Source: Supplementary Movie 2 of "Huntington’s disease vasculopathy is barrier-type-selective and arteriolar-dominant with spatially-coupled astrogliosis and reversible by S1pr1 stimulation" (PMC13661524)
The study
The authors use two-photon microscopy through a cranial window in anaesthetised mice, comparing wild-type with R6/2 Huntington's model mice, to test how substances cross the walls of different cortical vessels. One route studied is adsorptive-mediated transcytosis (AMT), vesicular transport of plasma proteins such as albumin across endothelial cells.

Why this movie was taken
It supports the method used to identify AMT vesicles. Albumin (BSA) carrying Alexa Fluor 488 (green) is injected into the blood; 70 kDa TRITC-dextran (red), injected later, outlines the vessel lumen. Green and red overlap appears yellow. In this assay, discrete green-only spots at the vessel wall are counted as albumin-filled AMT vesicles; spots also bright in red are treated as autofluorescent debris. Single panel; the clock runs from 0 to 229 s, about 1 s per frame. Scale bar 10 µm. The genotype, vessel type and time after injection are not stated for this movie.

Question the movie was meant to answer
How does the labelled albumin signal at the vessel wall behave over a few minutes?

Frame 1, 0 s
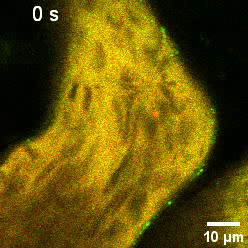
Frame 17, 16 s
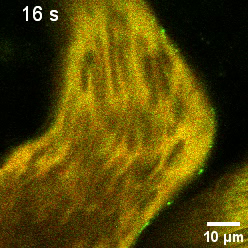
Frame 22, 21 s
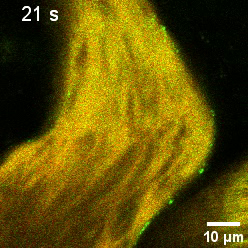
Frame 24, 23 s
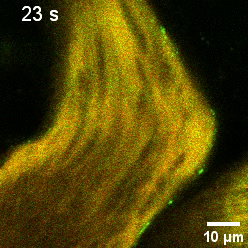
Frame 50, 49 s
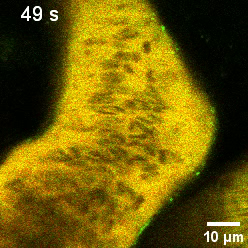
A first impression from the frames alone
One faint albumin punctum makes repeated outward and return runs along the endothelium. Seen (tracked in the notes): the punctum slides about 1.6 µm away from the apex in the first 12 s, parks, returns by about 2.3–2.5 µm by 40 s, then goes out again at 60–68 s and starts back. The main deposits do not make the same excursions. Known: endosomes move in bouts and can reverse on cytoskeletal tracks, whereas cargo dragged by flow should travel mainly one way. Inference: this is probably an albumin endosome shuttling over the same short stretch of an endothelial cell. If so, AMT spots that are counted as static include cargo moving sideways, which need not be crossing. Two faint spots alternating in brightness at either end of the stretch could mimic a shuttle.

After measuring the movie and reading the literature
Faint albumin spot shifts back and forth
In one living mouse brain vessel, the faint glow of labelled albumin at one place on the wall shifts about 2 µm one way and back, twice in about 90 seconds, most likely one moving packet, although overlapping neighbours are not ruled out.

Does a faint albumin spot in this vessel wall truly travel out and back? What cannot be tested comes first: no label for endothelium, microtubules or actin, no depth stack and no second fast movie exist. What drives the spot, and whether its cargo crosses, stay open.

Labelled albumin also fills the blood, so I subtracted the red lumen signal and followed the green excess along the wall. The signal shifts about 1.5 µm away from the apex by frames 13-16, comes back about 2 µm by 45-52 s, goes out about 1.7 µm between 61 and 72 s, and returns faintly by about 90 s. The first reader's path holds, except for a later first return. Empty wall gives a much weaker ridge. Image drift is a small fraction of a pixel, and neighbouring spots follow other paths.

Whether this is one moving spot is less certain. Two fixed spots flickering in turn are rejected at all six analysis settings and in simulation. Three fixed spots are harder to dismiss: at two of six settings they fit slightly better in raw residual, though with many more parameters. The data sit nearest to simulated moving spots but outside their range, and frames 11-12 show two spots together. One mover that sometimes overlaps a weaker neighbour would look like this. I put a single moving vesicle or cluster at a little over one half.

The movement shows no preference for continuing in the same direction from step to step (p = 0.39 and 0.93). Reversals on a cytoskeletal track are therefore not demonstrated; wandering in a small confined region fits as well.

The reader contrasted this spot with quieter main deposits. That is only partly right. Among four wall spots tracked in this one vessel, two make at least one out-and-back trip and one makes two. The bright spot's own trip of about 1.4 µm, out of step with the faint one, argues against drift and shows the behaviour is not special to one spot.

The authors made this movie to show that puncta move: its legend says 'dynamic', the reviewer reply 'motility'. The text read gives no path, speed or reversal; counts come from a single last frame, and Supplementary Figs. 2 and 3 show none. The nearest published result tracks liposomes in mouse brain endothelium, moving with and against flow with no net direction. Vesicles reversing under opposed motors are well known. What remains new is small: albumin, at one-second sampling, in one spot of one vessel.

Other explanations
1. Three or more nearly fixed puncta trading brightness, or one mover plus a fixed neighbour (about 25% together). For: 2 of 6 settings favour three fixed spots in raw residual; frames 11-12 show two spots; data fall between simulated classes. Against: simulated three-fixed data give -8,992 to -4,347, observed 1,123; BIC. Two fixed spots alone are rejected.
2. Different vesicles for the first and second trip (about 10%). For: dim interval 41-60 s. Against: peak persists there when pooled. Each half would still be lateral motion.
3. Focus change cutting an oblique structure (about 5%). For: single plane. Against: correlation with indirect focus proxies is at most 0.4 in size.
4. Tissue drift or local wall sliding (under 5%). Against: a check, and neighbours move differently. Weak positive correlation with the lower spot, r = 0.37, is not enough.
5. Cargo dragged by blood flow (under 2%). Against: reversals beside fast blood.
Within the moving explanation, motor-driven shuttling and confined diffusion are not separated.

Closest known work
Nearest, opened: PMC8257611. Two-photon tracking of transferrin-receptor-targeted liposomes inside mouse brain endothelium, 30 s frames for 30 min: movement with and against flow, median displacement near 0, also in stalled capillaries, inconsistent with diffusion. Same: lateral, flow-independent motion of cargo in the living wall. What is left as new: albumin rather than targeted liposomes, 1 s sampling, and one spot reversing over 2 µm within tens of seconds.
Opened: PMC6877292 and PMC10228387: same albumin puncta assay, counts; no motility in the passages read.
Opened: PMC10662051: purified dynein and kinesin on vesicles give runs, pauses and reversals resembling those of early endosomes in cells. Same: reversing motion; differs: reconstituted, motors known.

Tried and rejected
Measurements against or weakening the reading: observed fit statistics lie outside simulated moving data; three-fixed model wins in raw residual at 2 of 6 settings; no step persistence, p = 0.39 and 0.93; empty-window ridge beside the candidate correlates with it, r = 0.63, probably edge leakage, not proven; empty wall around s = 104 and 112 reaches z of 6-8, so single late bins with z 4-6 prove nothing; a simulated static spot at the dimmest brightness is occasionally misplaced by 1.2-1.7 µm; fit width broadens to 3-4 px in frames 41-56; the bright spot makes its own excursion.
Tried: green-only maximum projection, masked by lumen albumin; first registration attempt failed on a library argument, replaced by edge least squares; local-edge registration too noisy, SD 0.7 px, because of blood texture, so local tangential wall motion is judged from neighbouring spots only. No repeated frames.

